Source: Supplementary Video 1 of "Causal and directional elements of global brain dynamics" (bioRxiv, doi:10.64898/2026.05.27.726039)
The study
The authors image calcium signals across the whole dorsal cortex of awake, head-fixed mice through the cleared, intact skull, using a custom widefield macroscope. They ask how cortex-wide activity is organised in space and time.

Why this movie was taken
It is an example of the basic spontaneous recordings, made with no external sensory stimulus. The mouse is Cux2-CreER;Ai148, which expresses the calcium sensor GCaMP6f in superficial (layer 2/3) excitatory neurons. Left panel: dorsal view of the brain in greyscale, warped to the Allen CCFv3 atlas. The methods describe fluorescence change (ΔF/F0) corrected for blood-related signals with a 405 nm reference channel; spontaneous data were also filtered to 0.5–4 Hz. No colour bar is shown, so it is not certain whether dark or bright means higher signal. Right panel: simultaneous infrared video of the face, recorded at 125 fps and downsampled to match. Playback is at the brain-imaging rate, 31.25 fps. No clock or scale bar is visible in the frames supplied.

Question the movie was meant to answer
What does activity across the dorsal cortex look like over space and time in an awake mouse without stimulation, and what is the face doing meanwhile?

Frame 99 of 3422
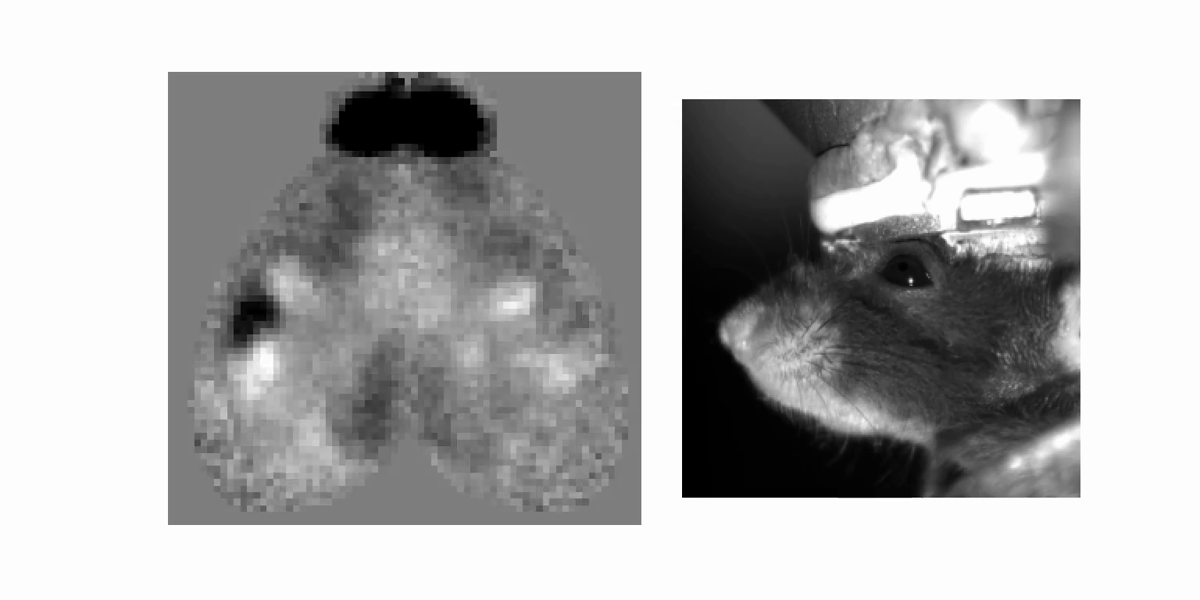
The film follows layer 2/3 excitatory neurons across the dorsal cortex of an awake mouse. When these cells fire, calcium enters and GCaMP6f brightens; each pixel pools many cell bodies and their processes, so it reports population activity rather than single spikes. From other work, these neurons link areas within a hemisphere and, through the callosum, matching areas of both hemispheres. Without a stimulus, activity here reflects internal dynamics, arousal and the animal's own movements, which is why the face is filmed alongside.

The cortex is already regionally patterned. Foci on both sides in probable somatosensory cortex share one sign, while strips flanking the posterior midline, probably retrosplenial, and patches of frontal motor cortex share the other. This rough mirror symmetry fits callosal coupling or shared input. It is incomplete: one lateral focus, probably in face or whisker somatosensory cortex, reaches the dark extreme in one hemisphere without an equal partner. Both olfactory bulbs sit together at that extreme, perhaps through breathing-linked activity, which can fall within the 0.5–4 Hz band. Bright probably means higher calcium, because the authors' companion recordings draw their patterns growing from dark to bright in the same greys; dark may then be only the filter's trough, not silence.

The mouse's eye is open; one frame cannot show whether it is whisking or sniffing.

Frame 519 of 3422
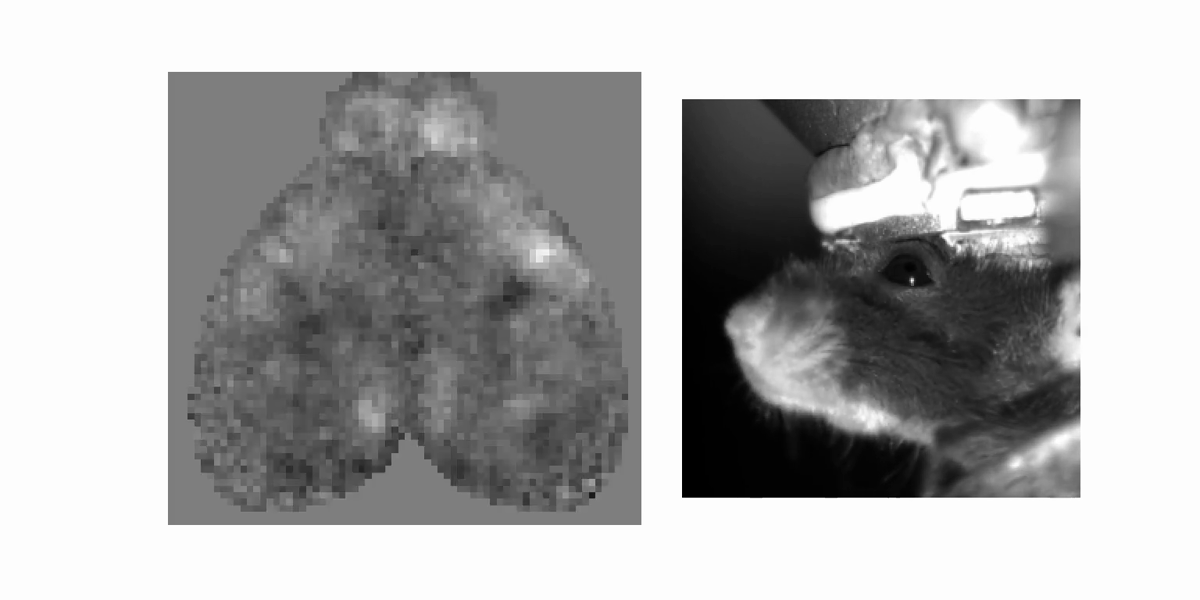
Over these roughly 13 seconds, the layer 2/3 populations pass rapidly through several cortex-wide patterns, with no stimulus given; states only 0.2 s apart often look unrelated. The strongest event comes at about 8.3–8.7 s. Probable visual and retrosplenial cortex is deeply dark on both sides while lateral sensory cortex is bright, then the posterior areas brighten strongly within 0.2 s and darken again by the next 0.2 s. The snout is nearly still, so this posterior swing needs no visible facial movement.

Probable anterolateral motor and orofacial cortex also alternates between dark and bright on both sides. Paired foci in more medial somatosensory cortex, perhaps limb or trunk, are dark near 12.1 s and bright 0.2 s later. Matching areas therefore often change together, which fits callosal or shared thalamic drive, although visual cortex sometimes brightens mainly in one hemisphere.

The mouse then begins to move its face. Near 12.9 s a dark strip runs along the midline and retrosplenial cortex, and at about 13.1 s the mouse blinks. By the end the nose is lifted and drawn back, the whisker pad is blurred, probably by whisking or sniffing, and the cortex shows only small foci. The olfactory bulbs reverse sign together throughout.

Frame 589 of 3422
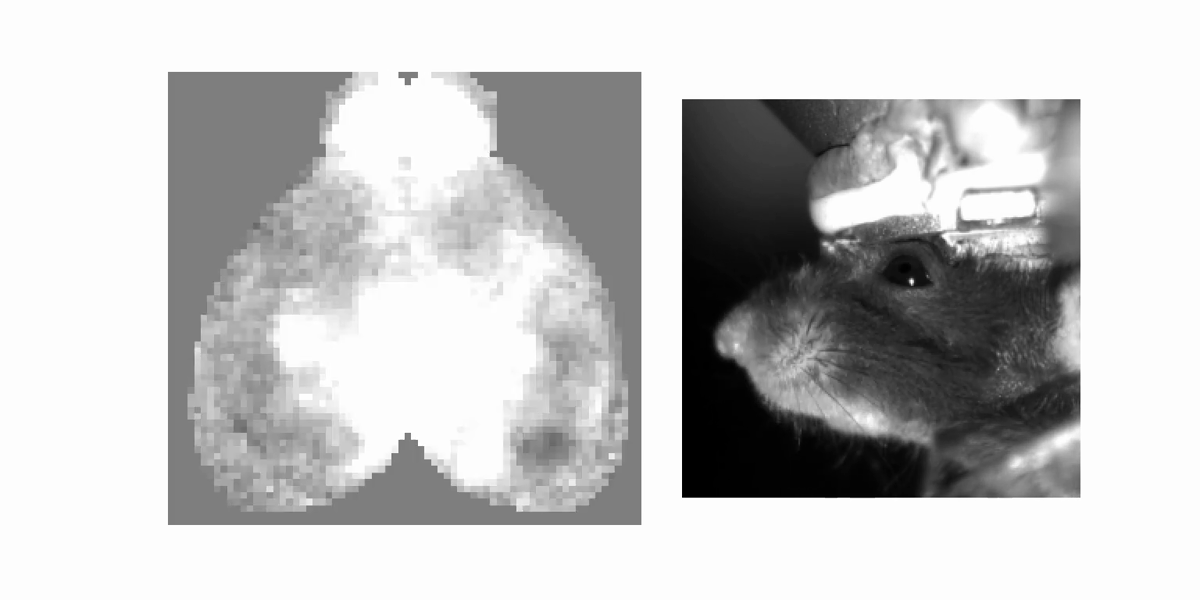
Within about two seconds, the layer 2/3 populations go from small local foci to a coordinated event across both hemispheres, and the mouse blinks during its build-up. Lateral and limb somatosensory cortex darkens first, more strongly in one hemisphere. A bright strip then fills the midline and retrosplenial border at about 17.5 s, while the whisker pad is blurred, and a sensory focus brightens mainly in one hemisphere. At about 18.3 s probable limb, parietal and retrosplenial cortex turns deeply dark just as the eyelid closes. The eye reopens over the next 0.2–0.4 s; in that time the medial territory reverses to bright, reaching saturation by 18.8 s. The midline itself stays dark for one step after its flanks brighten, so it lags them. Lateral margins and two frontal motor patches take part less.

Such breadth, with a blink and whisker movement, suggests a shared drive tied to facial movement or arousal. The blink precedes the bright peak, but cortex is already changing before it, so which leads is unclear. The dark-to-bright reversal may be partly ringing from band-pass filtering, and brain motion or residual blood signal may contribute.

The whiskers become distinct as the medial area brightens. The olfactory bulbs turn dark and then bright with the medial cortex, unlike their earlier mismatch with lateral areas.

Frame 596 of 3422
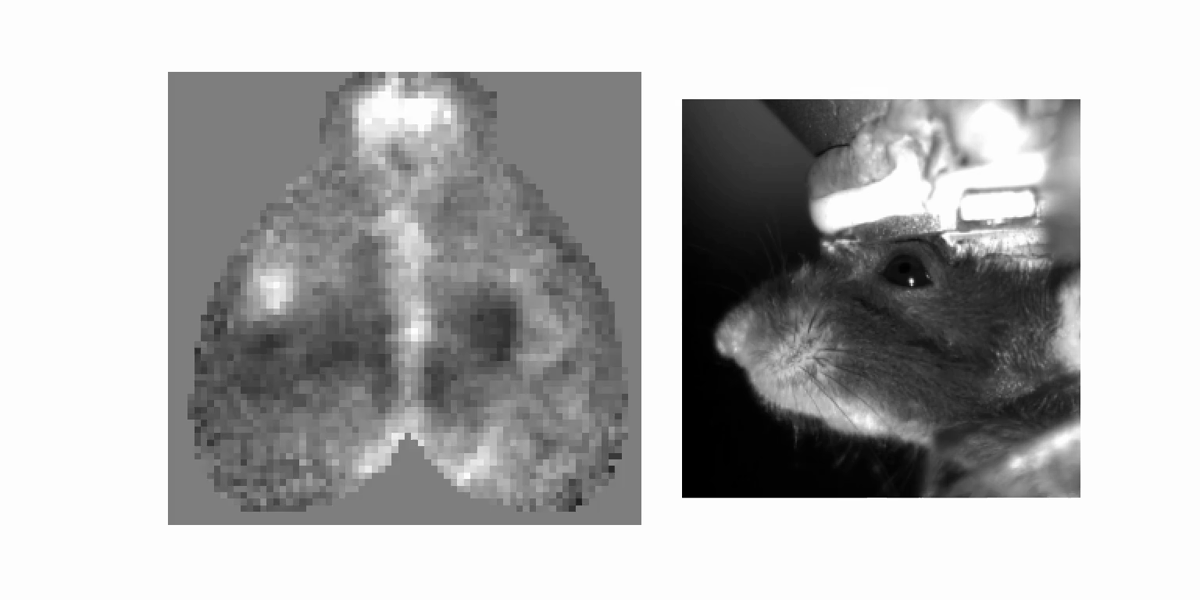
The broad medial event ends in about 0.2 s, and the layer 2/3 populations break up into smaller, less symmetrical domains. Retrosplenial, parietal and limb areas fall from saturation to mid or dark levels. One hemisphere keeps a compact bright focus in probable anterolateral somatosensory cortex. The other has a dark parietal or trunk focus edged laterally by a faint bright crescent. Shared drive has probably waned, letting local circuits diverge. The fall is about as fast as GCaMP6f can decay, and the band-pass filter sharpens it, so the dark areas may be undershoot rather than active suppression.

A narrow bright strip persists along the midline after its flanks have faded, just as it brightened after them, so it trails the adjoining cortex by up to about 0.2 s. The strip overlies the sagittal sinus, but the retrosplenial, cingulate and medial motor cortex beside it can also contribute; its lag could be neural or vascular. The olfactory bulbs fade at their margins but stay bright medially, outlasting most of the cortical event. The eye is now open and the mouse's face barely changes, so this break-up needs no new facial movement.

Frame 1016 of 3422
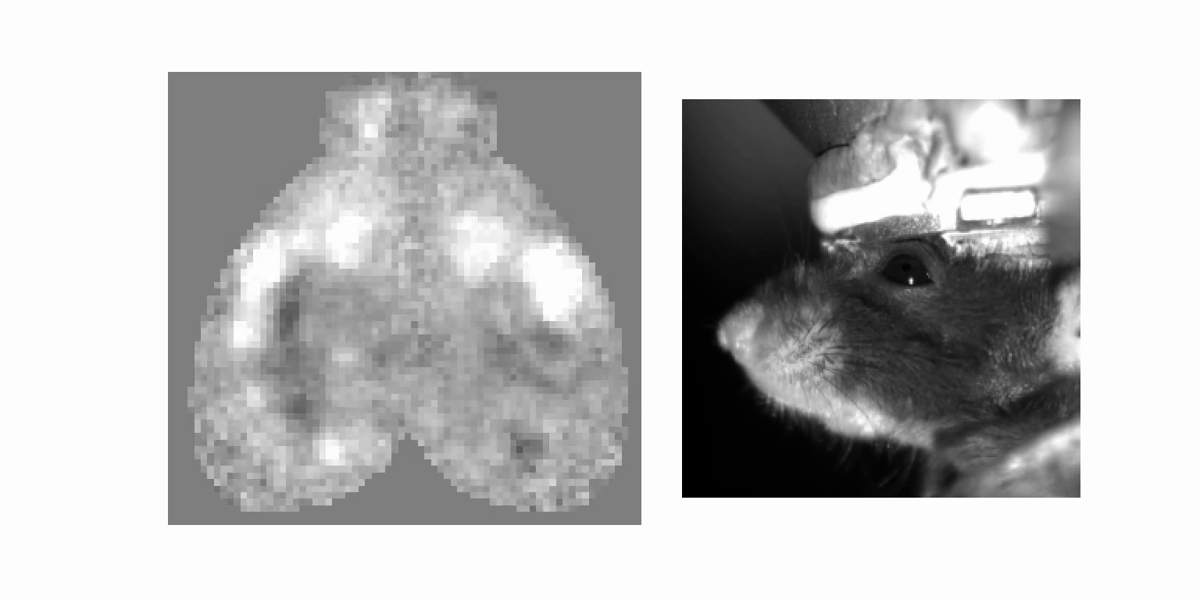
Over about 13 seconds, layer 2/3 populations return repeatedly to a shared motif: probable anterolateral motor and orofacial sensory cortex changes together on both sides. Around 21.2–21.7 s it goes dark, saturates bright and goes dark again, each reversal taking 0.2–0.4 s. During one later dark phase, paired bright foci appear in probable medial limb somatosensory cortex. Between these states, probable visual cortex brightens bilaterally but unequally.

A different event comes at about 24.8 s. The midline and retrosplenial cortex brighten together with one hemisphere's somatosensory cortex, while anterolateral cortex is dark, and the whisker pad blurs in the same step. Facial movement again accompanies midline activity, whereas the anterolateral swings often occur with a sharp whisker pad. Its bright outer rim suggests some brain motion.

The anterolateral territory finally resolves into two bright foci per hemisphere, one medial frontal, probably motor, and one lateral, probably orofacial or whisker sensory. In other work, reciprocal axons link such sensory and motor areas, and callosal axons link the hemispheres; that wiring may explain this four-part pattern. A dark band medial to the lateral focus is clear in only one hemisphere.

The bulbs match the anterolateral cortex at first, then oppose it, arguing against rigid coupling with that territory.

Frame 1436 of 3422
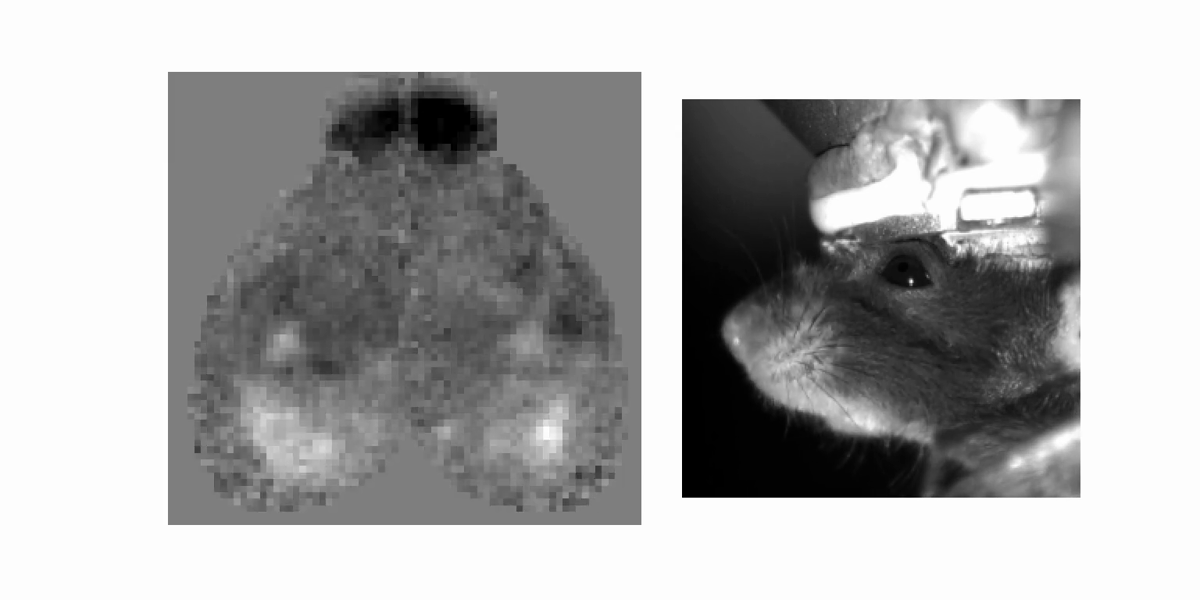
Over these 13 seconds, layer 2/3 neurons in lateral sensorimotor cortex swing strongly and repeatedly, then quieten as the face starts to move. Between about 38 and 41 s, anterolateral motor and orofacial cortex alternates bright and dark on both sides. At 40.2–40.9 s whisker sensory and frontal motor cortex join it, all dark, then all bright, then mostly dark, reversing within 0.4 s. The mouse's face is almost still throughout, so these large swings arise without visible movement, probably from internal dynamics or rhythmic input. At other moments one sensory focus takes opposite signs in the two hemispheres, so the symmetry can break.

At about 35.9 s, by contrast, the midline, retrosplenial cortex and olfactory bulbs brighten together as the whisker pad blurs. Near 42.9–43.0 s the mouse blinks and the snout begins to move. Only weak patches follow in posterior and medial cortex, so a blink does not always bring a broad event. Visual cortex is then modestly bright on both sides at the end, with the eye open; visual input, arousal or internal dynamics could each contribute.

The bulbs reach the bright extreme while the cortex is weakly patterned, once with the snout blurred and again near 43.8 s, also during snout blur. Sniffing could drive both peaks.

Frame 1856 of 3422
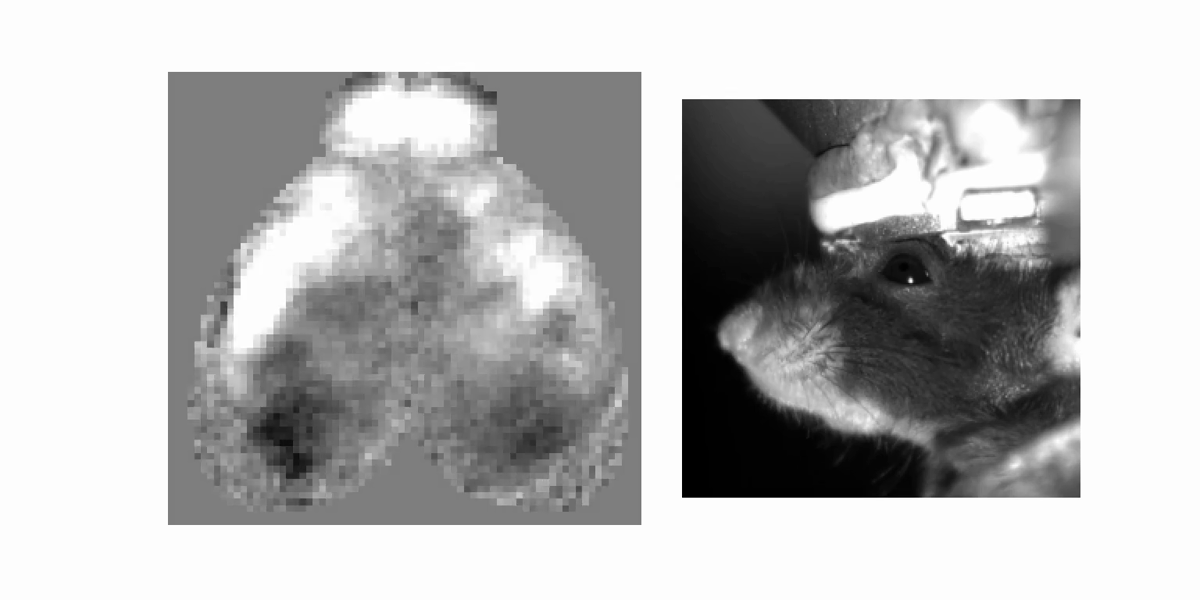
Over about 13 seconds, layer 2/3 populations pass through lateralised states and then one of the broadest medial events so far. Early on, probable whisker or orofacial sensory cortex is bright in one hemisphere and dark in the other. Homotopic areas can therefore take opposite signs, so callosal links do not enforce matching activity.

Activity then moves medially as the snout becomes active. Paired retrosplenial areas are deeply dark near 53.3 s and saturate 0.2 s later; the midline and limb cortex brighten next. At 54.9 s limb, trunk and retrosplenial cortex turn deeply dark on both sides. By 55.3 s the eye is closing, and at 55.5 s, with the eye nearly shut, medial cortex saturates from frontal areas to the posterior edge. It has largely fallen 0.2 s later as the eye reopens. A blink-linked movement or arousal signal could drive this, though brain motion may add to it.

As the face calms, sensory and parietal domains swing hard on one side at a time (56.7–58.0 s), so local or unilateral input dominates. Finally a bilateral, uneven anterolateral band brightens while visual cortex darkens.

The olfactory bulbs are dark with the medial dark state and bright with its peak, but dark again during later one-sided swings, so their coupling to cortex changes.

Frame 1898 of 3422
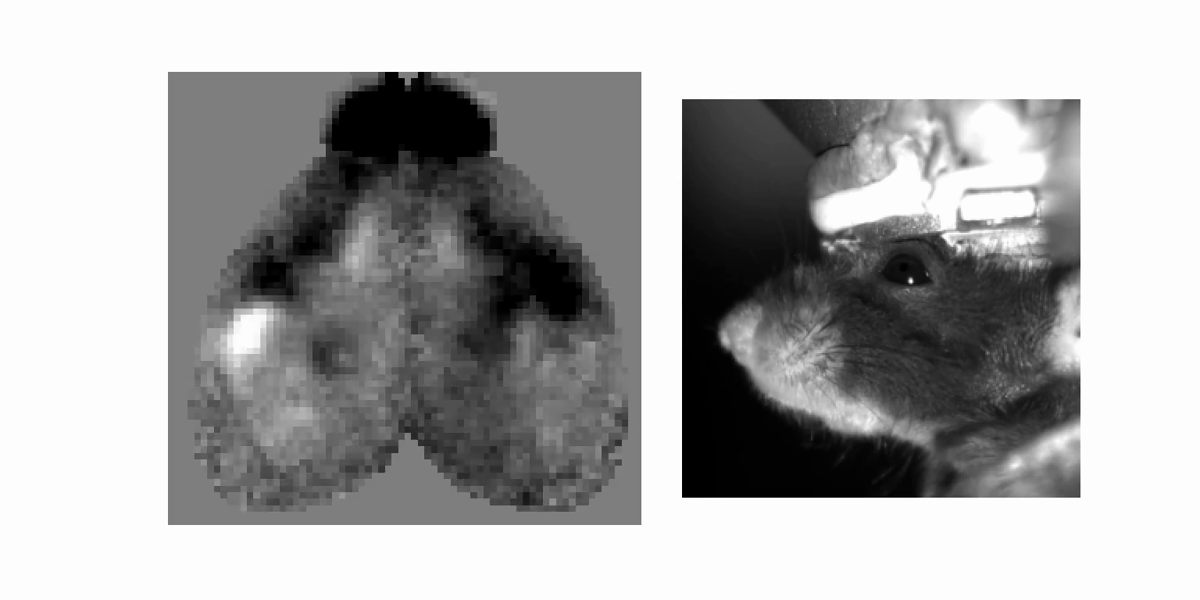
Over about 1.3 seconds, layer 2/3 populations in probable anterolateral motor and orofacial sensory cortex swing together in both hemispheres, from bright to deeply dark, back to bright, then dark again. The rapid reversals suggest rhythmic shared drive, perhaps licking- or breathing-related input or internal dynamics, though the band-pass filter favours such swings.

Just behind this territory, small lateral foci, probably in whisker somatosensory cortex, repeatedly take the opposite sign: dark on both sides while the anterolateral band is bright, then bright on both as it darkens. Neighbouring body maps may therefore be driven in alternation or with a delay; inhibition between them is only one possibility. One hemisphere's focus finally fades while its partner stays bright, so the pairing is loose. Visual cortex briefly brightens on both sides from its earlier dark state, then weakens.

The olfactory bulbs also alternate, but their phase shifts relative to the anterolateral cortex, again favouring partly separate rhythms. The snout scarcely changes, so no obvious facial movement accounts for these swings.

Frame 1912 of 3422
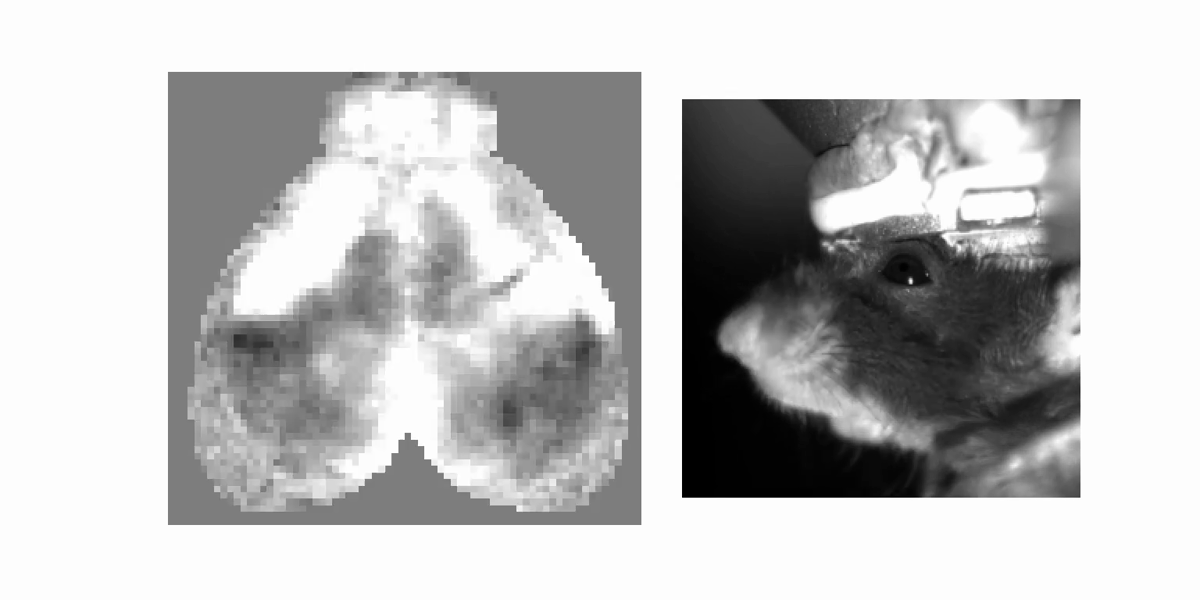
Within about half a second, the layer 2/3 populations go from a brief lull to one of the broadest events so far. The earlier motif first dissolves: the unilateral lateral sensory focus fades and the dark anterolateral bands shrink. Then, within about 0.2 s, anterolateral motor and orofacial cortex, the posterior midline (probably retrosplenial) and the olfactory bulbs all become bright. Medial frontal and probable whisker or parietal areas stay darker on both sides, preserving the contrast between neighbouring territories.

The whisker-pad fur blurs and the jaw outline changes over the same step, so this event, unlike the preceding swings, accompanies clear facial movement. In other work, movement and arousal raise calcium across dorsal cortex, which fits bright meaning higher signal. Here the movement-linked medial territory and the anterolateral territory, which swung alone a moment ago, brighten together, so two networks may have been recruited at once. Brain motion may contribute, since a thin, vessel-like dark line and the outer margin stand out.

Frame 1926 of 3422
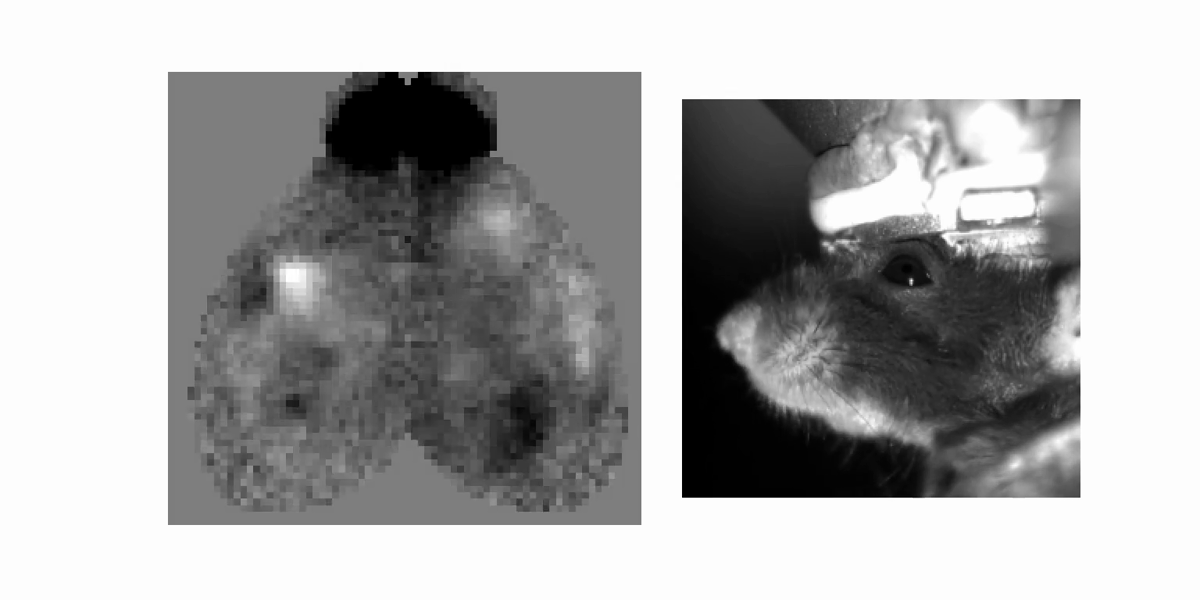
The broad event collapses and leaves layer 2/3 populations in a weak, asymmetric state. Anterolateral motor and orofacial cortex falls from saturation to near neutral within about 0.2 s. Retrosplenial cortex and the midline fade more slowly, reaching neutral about 0.2 s later, so the two territories brightened together but do not end together. The fall is about as fast as GCaMP6f decays, and filtering sharpens it, so it is compatible with neurons that simply stop firing. The thin vessel-like line flips from dark to bright, so brain motion adds something to this event as well.

Smaller domains then diverge. Probable parietal or visual cortex in one hemisphere goes from bright to dark, while the other gains a compact bright focus in probable limb or whisker somatosensory cortex beside a dark lateral patch. Local or unilateral input could explain this.

The olfactory bulbs stay bright for at least 0.2 s after the anterolateral collapse, then reverse fully, so they do not simply follow that territory. The blurred snout sharpens and whiskers become distinct, so the cortical remodelling continues as visible facial movement subsides.

